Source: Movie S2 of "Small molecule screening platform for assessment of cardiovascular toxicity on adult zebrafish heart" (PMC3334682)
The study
The authors dissect whole hearts from anaesthetised adult zebrafish (wild-type AB strain, 4-6 months old), keep them beating ex vivo, add small molecules to the dish, and record the beating or calcium signals to test for cardiac toxicity.

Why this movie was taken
It is an example of a compound treatment. It shows one beating heart after Krebs buffer containing clofilium, a hERG potassium channel inhibitor, was added to a final concentration of 10 µM. A separate movie shows a heart with the DMSO control. This is a single-panel, transmitted-light colour view; no fluorescent marker is mentioned for it, so colour and brightness do not report a label. The frames carry no clock, scale bar or structure labels. The paper gives 5 Hz for heartbeat recordings, but whether that applies to this file is not stated, and about half of its frames are duplicates. Temperature and time since compound addition are not given for this movie.

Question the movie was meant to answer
How does the isolated heart beat in the presence of clofilium?

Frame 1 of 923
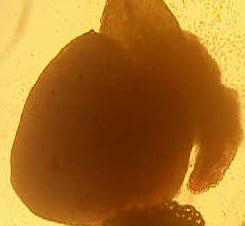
This is a whole adult zebrafish heart, cut free of its nerves and circulation but still able to beat, because pacemaker cells at the sinus venosus-atrium junction fire on their own. Normally the impulse crosses the atrium, slows at the atrioventricular canal, then sweeps the ventricle; each depolarisation lets in calcium, which drives contraction. With no labels, I assign chambers from anatomy. The large, dense sac is the ventricle, whose thick, trabeculated muscle absorbs most light. The paler cone leaving its base is probably the bulbus arteriosus, an elastic outlet that passively smooths ejection. The thinner, ruffled lobe beside the ventricle, separated from it by a cleft, is probably the atrium; its redder tip may hold residual blood. The dark mass by the ventricle's lower edge is unidentified, perhaps attached tissue.

Clofilium is already in the bath. It blocks the ERG channels that carry the repolarising potassium current IKr, so ventricular cells should stay depolarised longer and recover later. In zebrafish embryos, ERG blockers slow the heart and can make the ventricle skip every other atrial beat. The movie can test this through each chamber's motion. The ventricle looks rounded, possibly relaxed, but one still frame cannot establish phase, rate or rhythm.

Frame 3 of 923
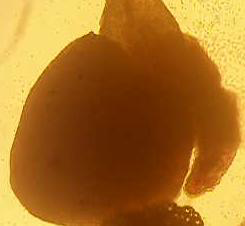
The heart is moving, so clofilium has not silenced it, though this step is too short to show a full beat. The clearest change is at the presumed atrium: its free tip extends away from the base and its inner side bulges toward the ventricle, narrowing the cleft, while its outer edge does not draw in. A contracting atrium should shorten and pull its tip back, so the lobe is more likely filling, or being stretched passively, than emptying.

The ventricle shows no sign of ejection. Its base and the tissue beside the bulbus seem to drop slightly toward the apex, but the dark mass and the surrounding debris shift too, so part of that is the dish or camera moving. Apart from this the bulbus keeps its place. The ventricle is therefore probably still relaxed, which would place this step late in diastole. Whether each atrial contraction is followed by a ventricular one, the test for ERG block, needs complete cycles.

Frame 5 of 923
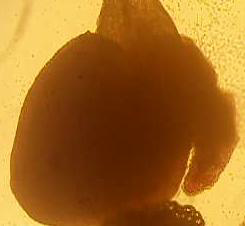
The ventricle is probably contracting now. The bulbus, the base and the atrioventricular region all swing together toward the ventricle's free side, and the atrioventricular region also drops toward the apex. A contracting atrial lobe would draw the base toward itself, not away, so atrial shortening cannot easily explain this pull; ventricular muscle can.

The swing carries the basal free flank outward by about as much as it carries the atrial side inward, roughly 2% of the ventricle's width, so the outline shifts without clearly narrowing. The dissected heart has lost its normal support, and a shortening chamber can tip the whole organ like this. Elastic rocking remains possible from one step.

The atrial lobe is carried along with the base: its outer edge moves inward and the cleft stays narrow, but its tip does not pull back. If the atrium contracted first, that may have fallen between the two images, because few images cover a beat. Slowing or skipped ventricular beats under clofilium remain untested.

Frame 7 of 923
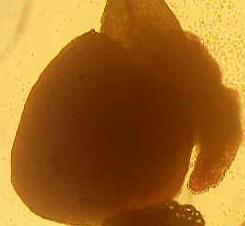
The heart is relaxing. Every part that moved in the last step now returns: the bulbus and base swing back toward the atrial side, the atrioventricular region rises away from the apex, and the cleft reopens. The dark mass by the ventricle's lower edge hardly moves, so this is motion of the heart itself rather than a shift of the dish.

The ventricle's free flank also comes inward, most clearly toward the base, but it moves with the bulbus and the opposite side, so it is recoil of the swing rather than a new ventricular contraction.

The atrial lobe swings outward as the base lets go of it, and the chambers lie almost as they did in the first image, with the cleft nearly as wide. That suggests one whole beat has passed, spread over only about three distinct images. With so few, the atrium's own contraction could easily be missed, so an atrial-to-ventricular sequence cannot yet be read and conduction under clofilium is still untested.

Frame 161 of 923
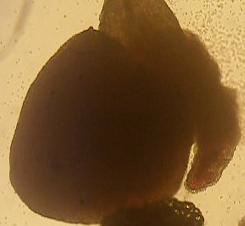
The heart has beaten regularly through about two dozen further cycles, so clofilium has not stopped its pacemaker. The beats come about 5% further apart after the first dozen, a small change of unknown cause.

In the latest beat, the presumed atrial lobe moves first: it presses against the ventricle and closes most of the cleft. The paler tissue between the bulbus and the lobe rises and bulges outward with it, so that tissue is probably atrial wall too. The bulbus and ventricular base stay still meanwhile. The base then swings toward the ventricle's free side, the atrioventricular region drops toward the apex, and everything returns. The second pull opposes the first and moves the bulbus much further, so ventricular contraction explains it better than atrial recoil.

The impulse therefore probably crossed the atrioventricular canal. The same ventricular swing recurs every three or four images with none missing, which argues against the skipped ventricular beats that ERG blockers cause in embryos (PMC3429032). The ventricle keeps its broad outline, without lasting dilation or contracture. Prolonged repolarisation under IKr block remains possible, but motion does not report it directly.

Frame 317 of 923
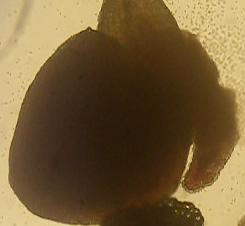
The heart has kept its rhythm through about two dozen more cycles, and the ventricle swings in each one, with no lasting ventricular dilation or contracture. In the latest beat, the presumed atrial lobe first fills, then its tip pulls back toward the base and its outer edge draws in, narrowing the cleft. By that image the bulbus has only begun to tilt toward the ventricle's free side, as expected if ventricular contraction is just starting while the atrium finishes. In the next image the cleft is already wide open and the heart is recoiling, so the peak of this ventricular contraction fell between images. The beat just before it shows the full swing.

The ventricle's outline hardly narrows. That need not be a drug effect: a dissected heart has little blood to stretch its muscle, and the dense wall hides inward movement of the trabeculae. IKr block should mainly delay repolarisation, which motion alone cannot show.

The atrial lobe's resting position is creeping: its tip reaches slightly further from the base and the cleft between beats is narrower than before. The atrium may be filling or losing tone, or the heart may be settling.

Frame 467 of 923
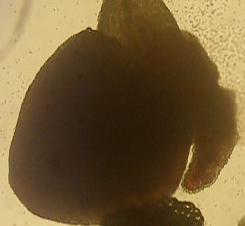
The heart is still beating with much the same form, so its pacemaker and contractile muscle have kept working in clofilium. Neither chamber shows contracture, and the ventricle still answers every cycle.

In the latest beat, the atrial lobe first fills: its tip extends toward the apex and its outer edge moves outward. By the next image the lobe has drawn in, its tip has pulled back, and the base is already starting to tilt toward the ventricle's free side. The cleft then reopens fully in a single step, so nothing here shows a quick pull with a slower return.

Lobe and base seem to move together in this beat only because the height of atrial contraction fell between images. A few beats earlier one image catches it: the cleft is almost shut, the lobe's tip is lifted and the paler basal tissue bulges upward, while the bulbus is still at rest. The ventricular swing follows in the next image. The atrium therefore leads, and conduction across the atrioventricular canal is well supported. Any repolarisation delay from IKr block remains hidden.

The lobe continues to rest slightly closer to the ventricle than before.

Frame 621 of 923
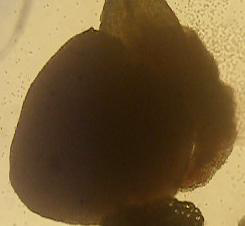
The heart keeps beating in clofilium with little change in form, and the latest image catches atrial contraction almost at its height. The presumed atrial lobe nearly closes the cleft; its tip lifts toward the base, its outer shoulder draws in and rounds, and the paler tissue beside the bulbus bulges upward.

The ventricle has not yet responded. The bulbus and the ventricle's free flank shift very slightly toward the lobe, the opposite of the swing seen during ventricular contraction, so they are probably being drawn along by the atrium. Rigid rocking would carry both sides in one direction. The atrium is therefore shortening by itself while the ventricle is still relaxed, which is what a delay at the atrioventricular canal would allow.

The image before this is not a pause: between the wide-open cleft and this contraction, the lobe swings outward and its tip extends toward the apex, so the atrium is filling. The preceding reopening was abrupt, within one step. Beats over this part come at a steady interval, with no long diastole and no skipped ventricular response that would suggest drug-induced block.

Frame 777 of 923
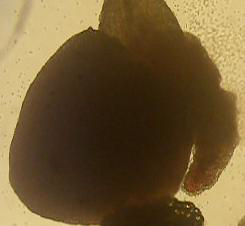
The heart is still beating in clofilium, with no arrest or contracture, and this beat separates its chambers clearly. The presumed atrial lobe goes first: it rounds up, pulls its shoulder toward the base and nearly closes the cleft, while the bulbus and ventricular outline hold almost still. The cleft then reopens, the base swings toward the ventricle's free side, and the ventricular wall facing the lobe draws inward as the atrioventricular region drops toward the apex. Everything then recoils.

Those opposite pulls at the atrioventricular junction fit atrial shortening followed by ventricular contraction, so the impulse probably crossed the canal, as it appears to do in each of the roughly two dozen beats since frame 621.

The ventricle's free flank is not still during its contraction: near the base it moves outward about as far as the bulbus tips, and the lower margin shifts outward too, while the middle of the flank hardly moves. The chamber thus swings more than it visibly narrows. Shortening may be modest or hidden in the trabeculae, and part of the motion is tipping of the whole organ. Delayed repolarisation remains untested.

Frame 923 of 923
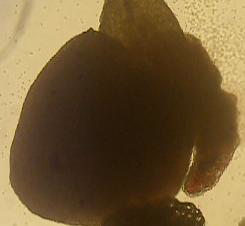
The heart is still beating at the end of the movie in 10 µM clofilium, and its last beat repeats the two-step pattern of frame 777. The presumed atrial lobe shortens first: it rounds, lifts its tip toward the base and nearly closes the cleft. The pull then reverses abruptly. The bulbus and base swing toward the ventricle's free side, the atrioventricular region drops toward the apex, and the cleft-facing ventricular wall draws inward. That suits ventricular contraction after an atrial impulse, with tipping of the whole organ adding to it.

The chambers then swing back. The base seems to settle slightly nearer the apex than before, but the dark mass beside the heart shifts the same way, so the dish or camera moved and this is not incomplete recoil.

The ventricle has answered every cycle in this last part too, at a steady interval. The atrial lobe now rests longer and closer to the ventricle than earlier in the movie, so its resting state has kept creeping.

Clofilium has therefore not caused visible arrest, contracture or skipped ventricular beats here. Delayed repolarisation from IKr block remains unresolved; it would need electrical or calcium recordings.

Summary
The adult zebrafish heart generates its own rhythm: pacemaker cells fire near the atrial inlet, the impulse crosses the atrium, and it is delayed at the atrioventricular canal before activating the ventricle. Calcium entry then shortens the muscle. This heart kept beating in clofilium from frame 1 to 923, about 141 beats, one every 6.5 file frames (3.3 distinct images). The interval lengthened by about 5% after the first dozen beats and then stayed nearly constant.

Single beats are sparsely sampled, so some (1–7, 317, 467) miss the height of one chamber's contraction. Because each beat is sampled at slightly different moments, all beats together show one cycle. The atrium fills, then shortens: its tip lifts, the cleft closes and the paler tissue beside the bulbus bulges toward the base, with the bulbus still. The base then swings the opposite way, toward the ventricle's free side, and the atrioventricular region drops toward the apex. Everything then recoils. The ventricle keeps its broad outline. IKr block probably prolonged repolarisation, as another IKr blocker, E4031, does in zebrafish hearts ex vivo (PMC10418701), but motion does not show it.

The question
In 10 µM clofilium the isolated heart beats steadily, atrium before ventricle. A ventricular swing follows every three or four images throughout, with none missing, so there is no sign of the 2:1 block that ERG blockers cause in embryos (PMC3429032). Atrial shortening is well supported. Ventricular contraction is supported by the timing, direction and size of the swing, though whole-organ tipping contributes and the outline barely narrows.

The companion movie, a similar-looking heart in Krebs buffer and then DMSO, beats less regularly, with ventricular intervals of two to seven images where measured (mean about 4.6 before and 5.4 after the brightness jump that probably marks the addition). By image count, then, the clofilium heart is not slower and is more regular. Neither file states its frame interval, and the hearts' histories are unknown, so this cannot be called a drug effect. If distinct images came at 5 Hz, the clofilium heart beat about 92 times a minute. The ventricular swing fills about 30% of the cycle in both, with no obvious mechanical prolongation, but the sampling is coarse. The movie shows a surviving, coupled beat, not absence of a clofilium effect.

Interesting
1. The atrium's resting position creeps through the whole movie. Between beats its tip reaches further from the base, and the visible cleft before atrial contraction shrinks by more than half. The atrium could be filling or losing tone, or the heart could be settling. The shift is fairly certain, its cause is not. Tracking lobe area with vehicle controls would separate these.

2. The ventricle swings more than it narrows. During its contraction the basal free flank moves outward about as far as the atrial side moves inward, while the mid-flank hardly moves and the whole silhouette shrinks by only about 1.5%. Shortening may be hidden in trabeculae, weak because the chamber is underfilled, or masked by tipping. I am sure of the motion, not the cause. Calcium imaging, strain mapping and controlled filling could test it.

3. Closure depth seems to vary between cycles, but this comes from sampling each beat at a different phase. Odd and even beats have the same strength to within about a tenth, so alternating contraction, which slowed repolarisation can favour in other hearts, is not evident. Smaller alternation, or alternation in the action potential alone, would need high-speed voltage and calcium recording before and after clofilium.

